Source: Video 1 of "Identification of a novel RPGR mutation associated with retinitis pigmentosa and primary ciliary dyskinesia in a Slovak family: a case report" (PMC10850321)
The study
The authors examine two young brothers with retinal dystrophy and recurrent respiratory infections for suspected primary ciliary dyskinesia, a disorder of motile cilia. They use a clinical questionnaire, nasal nitric oxide, electron microscopy, high-speed video microscopy and genetic testing. The genotype is withheld here because it is a finding of the study.

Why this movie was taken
It is part of the high-speed video examination of the airway lining. Cells were brushed from the inferior turbinate of the nose after 3 weeks without infection, suspended in RPMI 1640 medium warmed to 35°C, and filmed within 10 min of slide preparation. Inverted phase-contrast microscope, 400× magnification; no stain or fluorescent marker, so grey levels are optical contrast only. Single panel. Recorded at 500 frames per second, but the playback speed of this file is not stated and many frames are repeats. No clock or scale bar. Which brother is shown is not stated.

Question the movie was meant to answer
What do the brushed nasal epithelial cells look like, do they carry cilia, and if so, what are the cilia's length and movement?

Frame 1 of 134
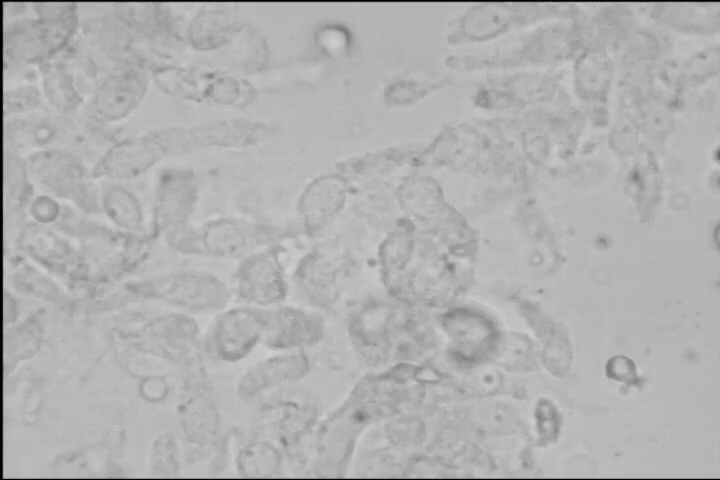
The nasal lining is a pseudostratified epithelium in which columnar ciliated cells stand among mucus-secreting goblet cells, above basal cells that renew them. In healthy airway, each mature ciliated cell carries roughly 200 or more apical cilia, about 6 to 7 µm long. Axonemal dynein motors bend them in coordinated strokes, usually around 10 per second at this temperature, to sweep mucus toward the throat. Photoreceptors also depend on a modified, non-motile cilium, so a ciliary defect could connect these brothers' retinal and respiratory disease. The test asks whether the brushed cells carry cilia, how long they are, and whether they beat.

Brushing has broken this epithelium into loose clusters and single cells. Many cells keep the elongated, tapering form of columnar epithelium, with oval nuclei and, in several, a dark dot that is probably a nucleolus. Round, strongly refractile bodies among them could be rounded or damaged cells, blood cells or bubbles. Along the free cell edges, including those facing open medium, I can make out no clear fringe of cilia of normal length. Short, sparse or out-of-focus cilia could be missed in this soft image, and non-ciliated cells may have been sampled. One frame cannot show whether anything beats.

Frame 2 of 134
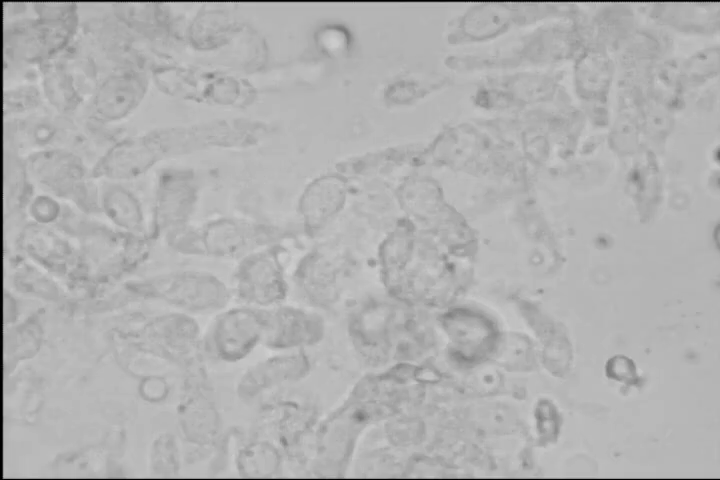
The brushed cells hold the same shapes and positions over this step, and no cell edge shows a bending cilium, a flicker or a displaced neighbour. The columnar cells bordering open medium, where a beating tuft would be easiest to notice, keep smooth, unchanged outlines, and the small particles suspended beside them stay in place.

This does not yet show that the cells lack motility. A normal nasal cilium takes roughly 100 ms per beat cycle, whereas neighbouring frames at the original recording rate are only 2 ms apart, about one fiftieth of a beat. The frame may also simply be a repeat of the last one. Stillness here therefore fits absent cilia, immotile cilia, or too little elapsed time for a stroke to show. Longer observation of these free edges and nearby particles is needed to separate them.

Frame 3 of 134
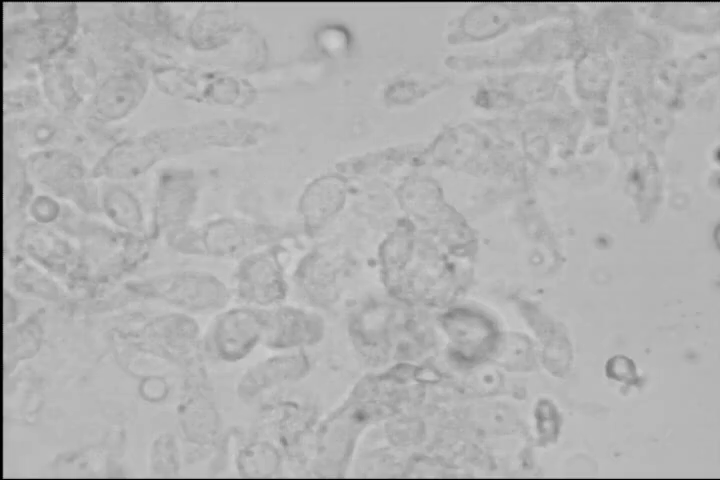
The brushed cells again show no clear movement: no edge plainly bends, and the loosely attached cells are not rocked as a beating neighbour would rock them. The only hint is a faint change of tone in the fluid beside the free, blunt end of one of two touching cells in the central cluster, close to the noise level. Because so little time may have passed, this adds almost nothing to the case for or against ciliary motility.

Cell shape is more informative. One detached cell in the left-hand cluster narrows to a tail at one end and is broad and rounded at the other. In columnar airway cells the tail is usually the basal end, so the broad end is probably apical, where cilia would stand. I can resolve no tuft there, only a smooth outline. This could mean that cilia are missing, too short to resolve here or lost during brushing, or that this is a non-ciliated cell.

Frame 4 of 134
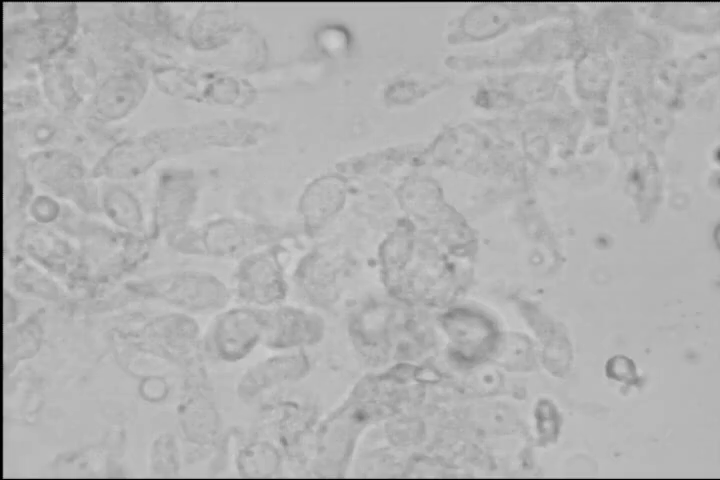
Most of the brushed cells stay still, but the fluid touching the free, blunt end of one of the two touching cells in the central cluster changes again, and a faint grey streak begins to stand out from that edge. A cilium swinging into view could do this. The streak is still faint, so one step does not yet show dynein-driven beating.

Another place to look for cilia is a straight-sided cell in the left-hand cluster, whose blunt, flat end faces open medium and carries a narrow dense band. That shape fits a columnar cell seen side-on, with its apical surface at the flat end. In ciliated airway cells, basal bodies and their rootlets, with mitochondria just below, crowd under this surface and can make it look dense. The band is therefore possibly a ciliary base, but a tilted cell edge or short, matted cilia could look similar. I can resolve no normal-length cilia projecting beyond it, and the band keeps its shape. If this is a ciliated cell, its cilia are missing, very short or out of focus.

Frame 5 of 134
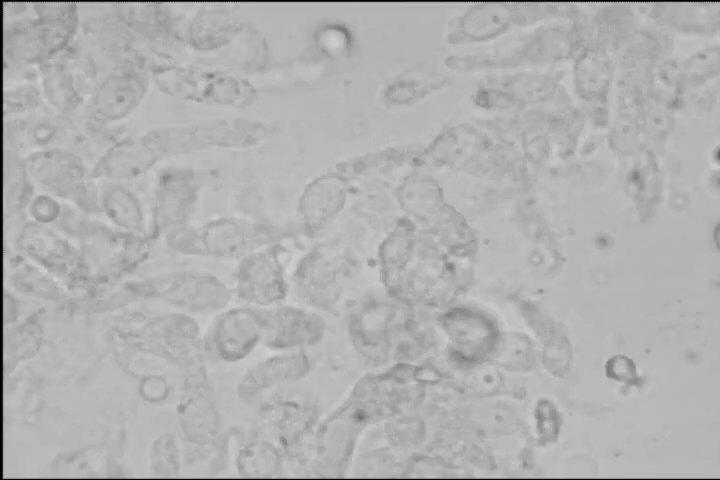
The blunt-ended cell of the touching pair now shows a thin grey streak reaching from its free end into the fluid gap, roughly a third to half as long as that end is wide. It was barely visible one frame ago, while the cells around it have not shifted. A thin process that appears this quickly at the free end of a columnar cell is probably one cilium, or a few together, moving through focus. A passing thread of mucus could look similar, so a repeat is needed to show beating.

A club-shaped cell at the open margin of the central cluster offers both ends for inspection and stays still. Its round nucleus nearly fills the broad end, while the cell body narrows away from it. Airway columnar cells usually hold the nucleus toward the base, so the apical end is uncertain here, and brushing may have distorted the cell. I can resolve no normal-length ciliary tuft at either end. It could be a ciliated cell with missing or very short cilia, or a non-ciliated cell.

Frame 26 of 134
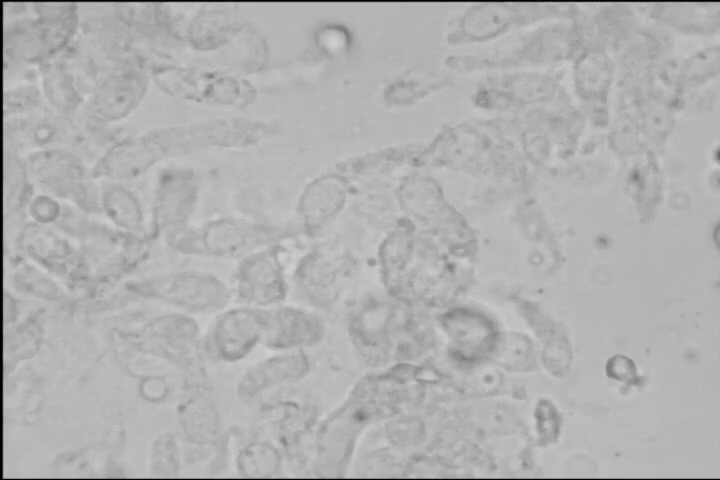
The blunt-ended cell of the touching pair beats: the thin streak at its free end swings from one side of that end to the other and returns to about the same place near frames 6, 14 and 22. A process that reverses and repeats while staying attached to the cell is best explained by a cilium, or a few moving together, bent by working dynein motors. A drifting mucus thread would not keep returning.

The rest of the brushed epithelium shows no such stroke. The club-shaped cell and its granule, and the cells around the narrow fluid gap in the central cluster, keep their places, and no other free edge gains or loses a fringe.

The rhythm also bears on time. If each frame were 2 ms after the last, a beat every eight frames would be about 60 per second, far above the roughly 10 per second measured in healthy children (PMC7545929). The real step between frames is therefore probably longer, and the beat rate cannot be read from this file.

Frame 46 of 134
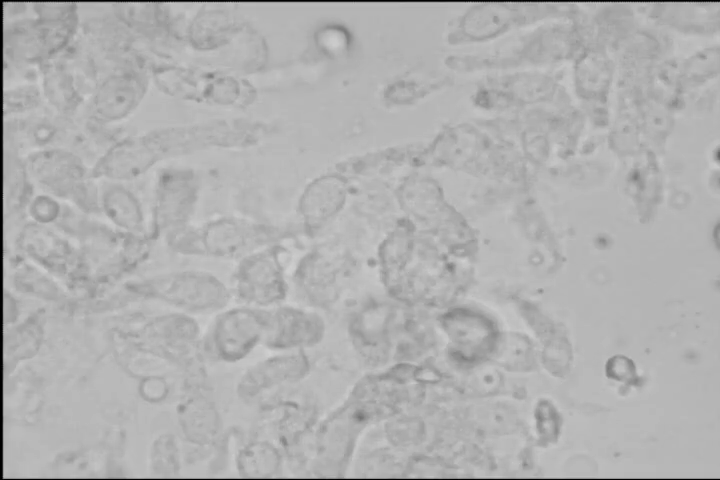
The blunt-ended cell of the touching pair keeps beating: its cilium leans toward the short columnar cell below the pair near frames 35 and 42 and swings to the opposite side near frames 38 and 46. The return every eight or so frames means the motor cycle repeats steadily, so dynein works in at least this cell. The club-shaped cell with its granule and the coarsely granular cell keep their places, and I find no similar rhythm on any other free edge.

The moving cilium and the still, bare-looking edges may say more together than separately. In other patients, losing dynein arms commonly stops the beat but leaves normal-length cilia standing on the apical surface. Here one cell moves a thin process while I can resolve no standing fringe on the others, so sparse or very short cilia seem more likely than a purely motor failure. Brushing damage, poor viability or sampling of non-ciliated cells could still leave most edges bare.

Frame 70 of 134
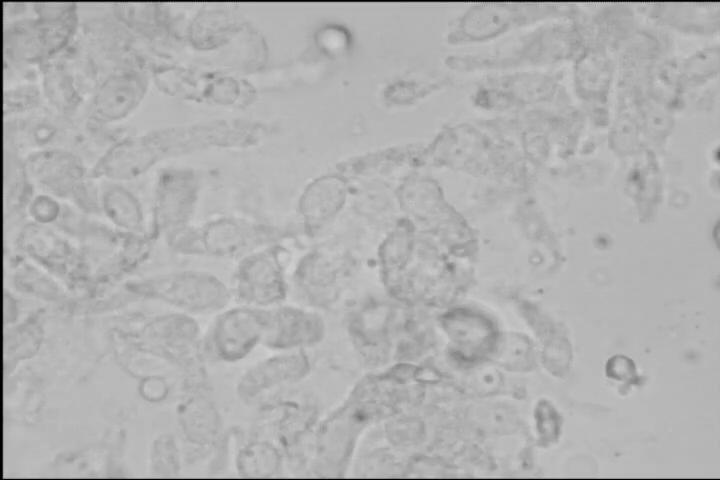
The blunt-ended cell of the pair continues to beat, reaching the same side of its stroke near frames 50, 58 and 67. Near frames 66 and 67 the cilium is visible as a thin dark line slanting from the cell's free end into the fluid gap. It looks roughly a third to half as long as that end is wide, which would be short for an airway cilium if the cell is of ordinary breadth, although a cilium tilted out of the plane would also look short. So few moving processes would push little fluid, and neither the cells beside the gap nor the rounder paired cell visibly rock.

Just below the paired cells, a short columnar cell turns a blunt end toward open fluid. A thin, dense edge there could be the apical plate where basal bodies dock, though a tilted membrane would look similar. I can resolve no fringe beyond it, and the edge keeps its angle. The contrast between these neighbours suggests that ciliation differs from cell to cell, or that the bare cell lost its cilia or never carried any.

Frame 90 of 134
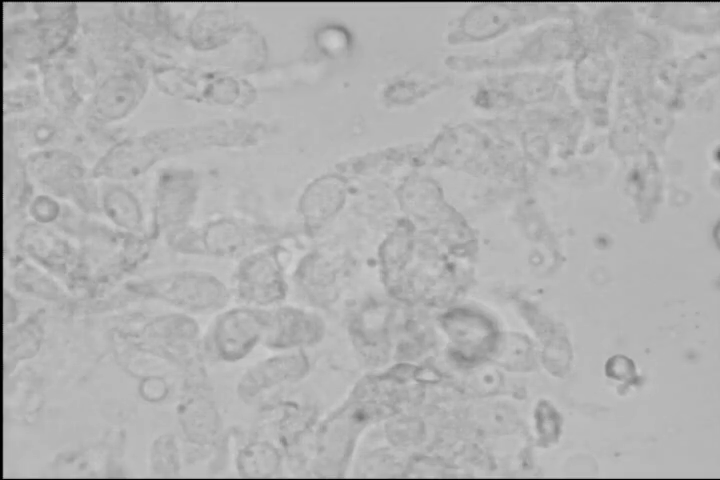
The blunt-ended paired cell keeps its cilium beating at an even pace, with strokes reaching the same side near frames 75, 83 and 90. The regular timing points to active bending rather than thermal jitter. A refractile body with attached particles in the open medium turns very slightly, as a loose particle can by Brownian motion or weak flow. The coarsely granular cell keeps its dense inclusions in place, and the short columnar cell below the pair holds its blunt, dense-edged end at the same angle without a fringe.

One moving cilium among many bare-looking edges favours too few or too short cilia over a general loss of motor force. Such a picture could arise if basal bodies fail to multiply or dock, if axonemes fail to extend, or if infection or brushing stripped the cilia. In some patients with CCNO variants, who make few cilia, the residual ones still move without obvious beating defects (PMC11115999). This movie cannot choose among these causes.

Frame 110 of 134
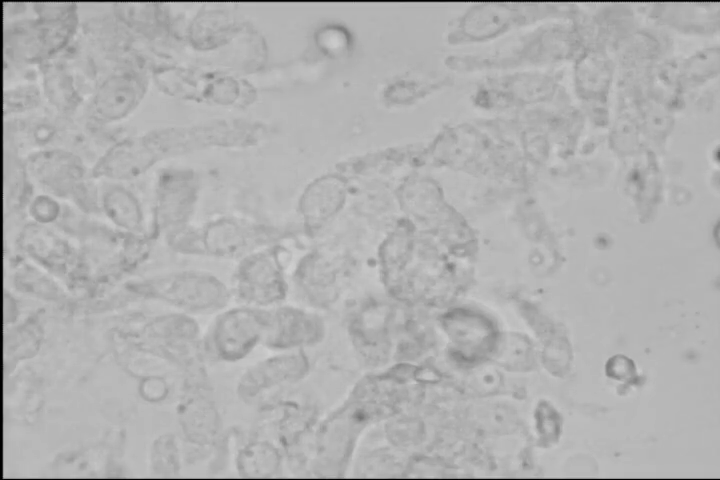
The blunt-ended paired cell still beats, its cilium reaching the same side near frames 91, 99 and 108, so the pace has neither slowed nor stopped. The stroke stays confined to that cell's free end. The cells around the narrow fluid gap neither rock nor separate, and the blunt-ended columnar cell below the pair gains no fringe. One beating point therefore does not drive the neighbouring tissue, and I see no directed stream of particles.

Sparse or very short cilia with some remaining movement fit better than intact but paralysed ones. In other patients with retinitis pigmentosa, RPGR variants can leave airway cells with fewer and shorter cilia, many of them static or with a restricted beat (PMC13178666). Poor ciliation is thus compatible with a gene shared by retina and airway, but this movie cannot identify the gene or exclude poor sampling.

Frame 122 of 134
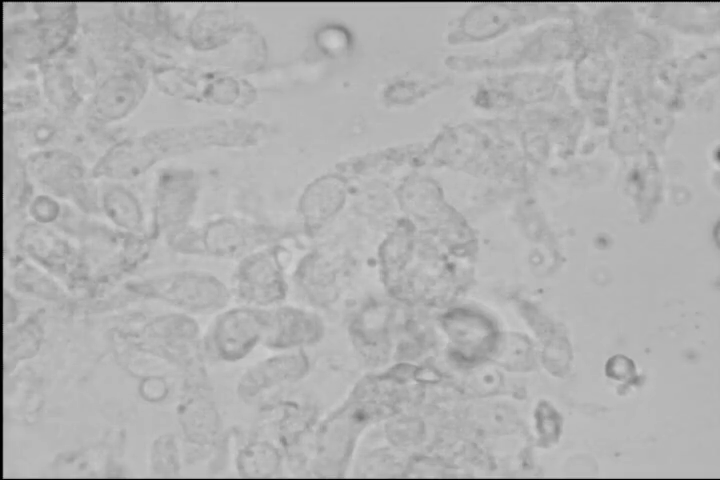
The blunt-ended paired cell makes further strokes: its cilium leans toward the short columnar cell near frames 115 and 116 and lies on the opposite side near frames 112 and 121. Beating that lasts this long shows that this cell is alive, with fuel and working dynein. The club-shaped cell and its granule stay in place, as does the coarsely granular cell, and no fringe emerges on the other exposed edges. The faint texture changes inside most cells are no larger than the image noise, so they show neither transport nor viability.

Since the start, this cell has completed about fifteen beats. At the roughly 10 beats per second of healthy nasal cilia, that would take about 1.5 seconds, but the file gives no time base, so a slow or fast beat cannot be excluded.

Sparse or very short cilia remain the best fit. In the nose, a surface with so few moving cilia could hardly propel mucus, which could favour repeated infection. Infection or brushing can also strip cilia, whatever the gene.

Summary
The nasal lining normally clears mucus when dynein motors bend the many cilia on each ciliated columnar cell. Here, brushing has broken it into clusters and single cells. Many keep a tapering columnar form and visible nuclei, but nearly all free edges look smooth, without a normal ciliary fringe. One exception is the blunt-ended cell of a touching pair in the central cluster. From about frame 5 a thin process at its free end swings back and forth, returning about every eight frames through frame 122. This is best read as one beating cilium, or a few moving together. I found no other edge with this rhythm, and the cells around it do not visibly rock. The kymograph samples a line far from this cell, so its level bands do not argue against the beat.

The playback rate is unknown. If each frame were a 2 ms step, the beat would be about 60 per second, far above the mean of 10.1 per second in healthy children (PMC7545929), so the real step is probably longer. So little ciliary movement could hardly propel mucus, which would favour recurrent infection, though clearance itself was not filmed.

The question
Partly answered. The brushed cells are mostly elongated or oval epithelial cells, with rounder bodies of uncertain identity. Cilia are very scarce: one cell carries a moving process and I can resolve no normal fringe on the other exposed edges, including the club-shaped and other blunt-ended cells. The visible part of the process is roughly a third to half as long as its cell's free end is wide, so it looks short, but tilt, blur and the missing scale prevent a measurement. It moves regularly, so motility is not wholly lost; its frequency and waveform cannot be judged. The study's second movie, from an unstated brother, shows a broad fringe of moving cilia on a cell cluster, so such a fringe can be resolved in comparable footage. Sparse or short cilia fit best here. Poor focus, stripped cilia and non-ciliated cells remain possible, and the movie cannot identify a gene.

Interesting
1. A beating cell lies beside a short columnar cell with a dense, bare-looking end. Ciliation may vary from cell to cell, or the bare edge may be a tilted membrane. In other patients, RPGR variants give fewer, shorter and often static or restricted airway cilia (PMC13178666), while some CCNO patients keep a few moving ones (PMC11115999). Confidence in the beat is high, in the cause low. Centrin, acetylated tubulin and FOXJ1 staining, with electron microscopy, would separate failed ciliation from stripped cilia; regrowing the cells in air–liquid culture would test whether the defect persists without infection.

2. The large, coarsely granular body in the central cluster contains dense inclusions. It could be a secretory cell, a leukocyte or several overlapping degenerating cells. Confidence is low. MUC5AC, CD45 and a viability dye would distinguish them and show whether goblet cells or inflammation accompany the bare edges.

3. The granule beside the coarsely granular cell may tremble very slightly at the rate of the nearby beating cilium, which would be a first sign of driven fluid. Some refractile bodies in open medium turn slightly, and a faint speck near a detached tapering cell grows sharper through the film, as particles drifting through focus can. Confidence is low, since these shifts are near the image's limit. Tracking in the original recording, with its timing, would separate Brownian motion from flow.

